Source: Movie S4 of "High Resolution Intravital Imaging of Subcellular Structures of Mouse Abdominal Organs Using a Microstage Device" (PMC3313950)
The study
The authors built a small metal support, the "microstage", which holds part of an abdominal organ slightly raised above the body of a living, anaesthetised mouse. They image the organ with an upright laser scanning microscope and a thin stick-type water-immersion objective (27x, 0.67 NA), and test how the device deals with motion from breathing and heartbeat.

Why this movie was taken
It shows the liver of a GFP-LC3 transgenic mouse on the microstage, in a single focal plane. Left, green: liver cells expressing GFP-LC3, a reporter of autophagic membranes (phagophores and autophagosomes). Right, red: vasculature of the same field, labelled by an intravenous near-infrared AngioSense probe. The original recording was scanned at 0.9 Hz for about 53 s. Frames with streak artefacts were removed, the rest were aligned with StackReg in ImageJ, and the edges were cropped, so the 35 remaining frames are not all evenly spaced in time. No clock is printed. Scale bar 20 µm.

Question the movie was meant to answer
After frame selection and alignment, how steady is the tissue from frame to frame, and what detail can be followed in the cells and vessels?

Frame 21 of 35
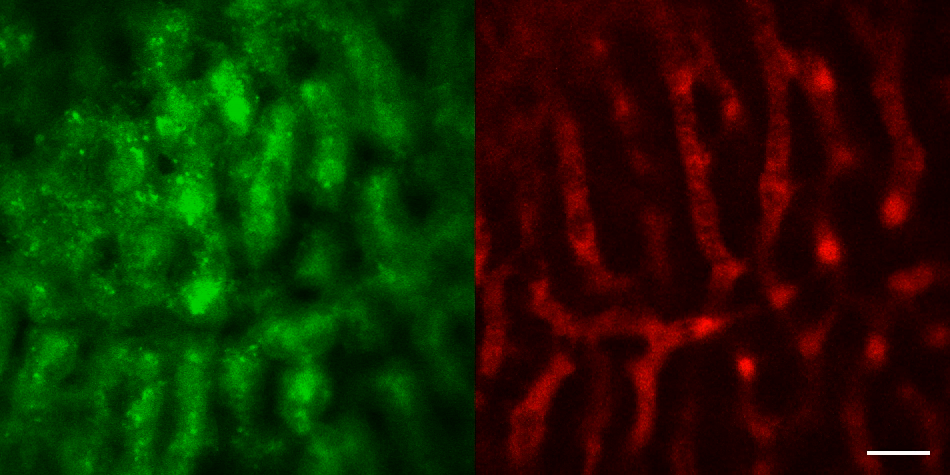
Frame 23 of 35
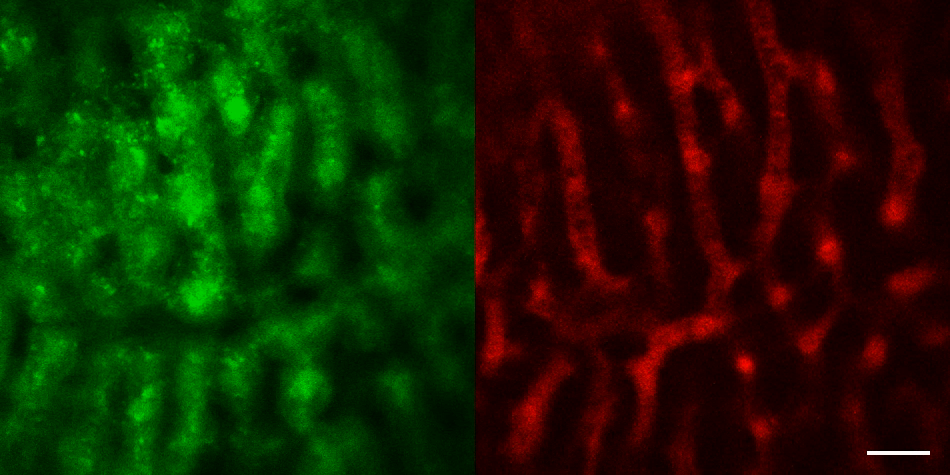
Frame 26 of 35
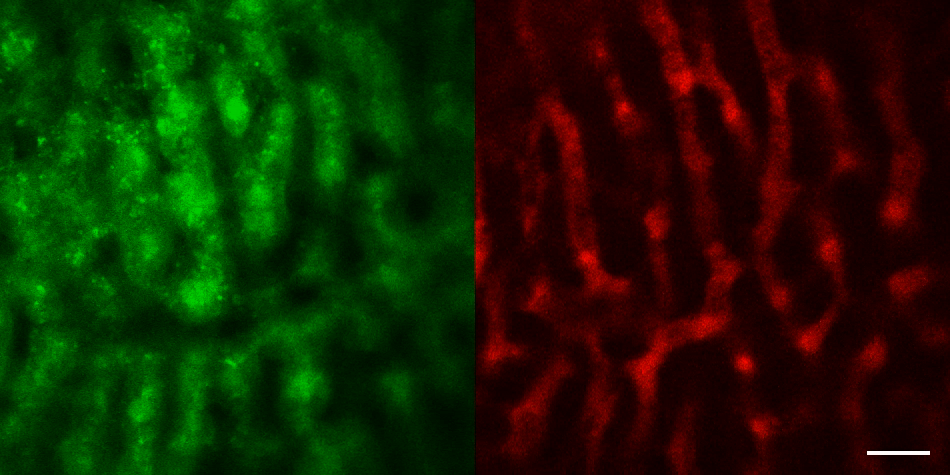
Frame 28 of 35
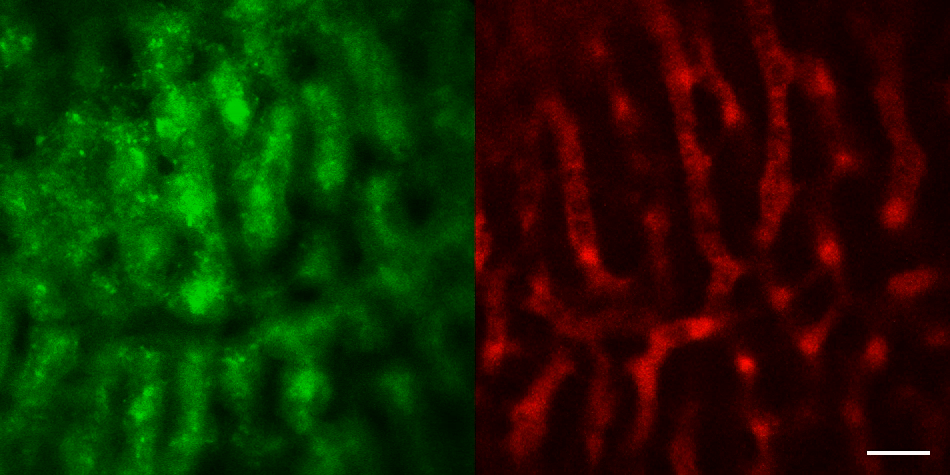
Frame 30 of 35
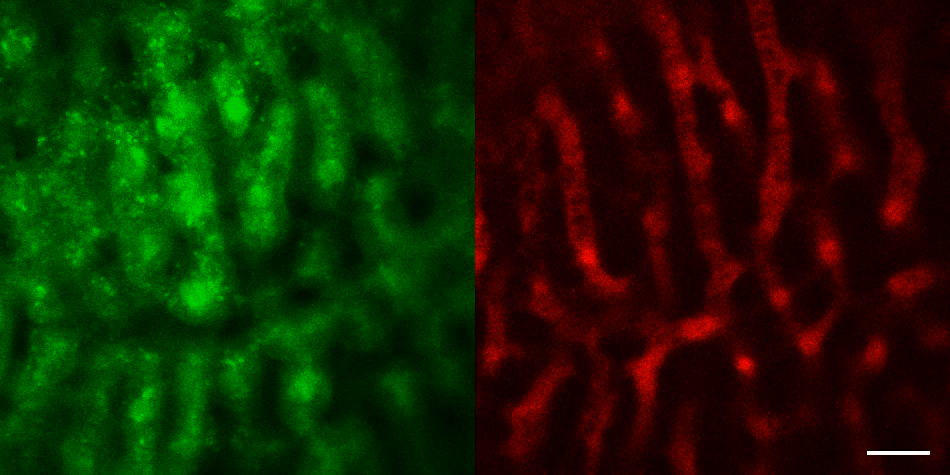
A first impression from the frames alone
Blood nearly stalls in one sinusoid while its neighbours keep flowing. Seen: from about frame 21 the same dark cells and plasma bands can be recognised from scan to scan in the left sinusoid. They creep away from its lower end at about 1 µm/s, then at about 0.3 µm/s by the end. In the middle and right sinusoids the contents are replaced between scans throughout. Seen: the creep keeps one direction while the depth shifts reverse, so focus does not produce it. Established: sinusoidal flow is uneven, and leukocytes, Kupffer cells and stellate cells can each impede it. Inference: a local resistance arises, or a pressure difference is lost, in one vessel, because a whole-organ fall in perfusion should slow its neighbours too. The cause could be physiological or local pressure from the mount.

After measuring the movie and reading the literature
Liver blood vessels slow down at different times
In a living mouse liver, blood in one small vessel slowed to about half a micrometre per second for some 20 seconds while its two long neighbours stayed too fast to follow, and a second vessel slowed at another time.

Untested first: no other movie can repeat this, no cell is labelled, and inlet and outlet leave the focal plane, so the cause is open.

The core observation holds for the vessel named. In the left sinusoid the pattern of dark cells and plasma bands can be tracked between scans in 12 of 14 late pairs (frames 21-35), but in 0 of 18 pairs from frames 3-20. In the middle and right sinusoids the late count is 0 and 1 of 14. Using the unselected Movie S2 for timing, the slow phase lasts about 23 s. Contents move towards the upper end at about 1 µm/s with jerks, then mostly 0.3-0.7 µm/s. The tissue is steady to about 0.6 pixel, the bands continue in raw frames, and they survive removal of the fixed pattern.

The claim of one stalled vessel is too strong. The far-right vessel also creeps, at frames 9-13 and 18-21, in 9 pairs and always in one direction. That makes 2 of 7 measured vessels, partly at different times. The left vessel was also slow in its first frames before speeding up. The picture is of flow that varies vessel by vessel within seconds, not of a unique event. Two lower vessels that looked persistent mostly show fixed structure.

A partner event was missed by the first reader. The branch above the fork of the left sinusoid dims in frames 16-20 and stays near background from frame 21. Of 323 vessel tiles, 8 lose over 40%, and 7 of these are on this branch. Focus explains little: 22% of the variance, against 86% with a step at frame 21, and frames matched for focus still differ about threefold or more. Against a causal reading, a step at frame 17 fits equally well, 18 tiles elsewhere brighten by over 40%, and the first slow phase occurred with the branch bright. I put resistance at or beyond the fork at 40%, and a pressure change upstream or in the network at 45%. Pressure from the support is possible and cannot be tested.

The paper mentions only moving dark foci; its figures show stills of liver and one traced cell in pancreas. The nearest paper I opened counts perfused and non-perfused areas in control mouse liver; sustained loss of flow is known in sepsis and sickle-cell disease, and transient stalls in brain capillaries. What remains new is one time course in one mouse: a new case of a known kind, of modest interest.

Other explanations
1. Change upstream or in network pressure, branch dimming as a result: about 45%. For: slow phase at the start with the branch open; a second vessel slows at other times; dimming could follow low supply. Against: loss is concentrated on one branch (7 of 8 tiles).
2. Pressure from the microstage or lens: about 10%, could act through either. For: the liver lobe rests exteriorised on the plate. Against: middle and right vessels, roughly 35-65 µm away, are unaffected. Contact position unknown.
3. Focus change: under 5% for the stall, perhaps 15% as a contributor to the branch dimming. For: slight slow green change in the upper-left corner and 18 brightening tiles. Against: travelling pattern, tissue steady, matched-focus pairs.
4. Stationary wall pattern: under 3% for the left vessel, where 12 pairs survive removal of the fixed pattern; it is the likely explanation for the lower-centre vessel.
5. Alias of fast flow: under 3%; irregular pattern, r often about 0.9.
6. Whole-organ fall in perfusion: under 3%; middle and right stay untracked.

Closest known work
Nearest opened: PMC3932198, mouse liver intravital counts of perfused sinusoids with non-perfused areas in control mice; same organ and uneven perfusion, no on-off time course in one vessel in the passages read.
PMC1550823 (opened): rat liver on a mechanical stage; non-perfused 'thrombotic' sinusoids 0% at 0 h, 11% at 20 h of sepsis; sustained and disease-driven.
PMC10526062 (opened): sickle-cell mouse liver, missing dextran read as stasis; same dye-loss sign, but regional.
PMC8962364 (opened): brain capillary stalling, 'transient interruption', linked to leukocyte plugging; same kind of event, other organ.
PMC7527534 (opened): review; sinusoid flow is routinely monitored.
PMC8754422, PMC13334891: openings only.
From memory, unverified: classic liver microscopy describes intermittent sinusoid flow and brief plugs. What is left as new: only the seconds-scale course of one vessel with its branch dimming.

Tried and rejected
Registration, alias and whole-field explanations for the creep. My earlier wording that only the left vessel slows: withdrawn, the far-right vessel slows too. My earlier 60% for a fork obstruction: lowered to 40%, because a step at frame 17 fits the branch as well as frame 21. Lower-centre and lower-left persistence: mostly fixed pattern. First kymographs were dominated by fixed spots. Activity map mixes brightness with flow. Movie S6 cannot test a stall. No speeds are given for fast periods because lags there do not beat the null.

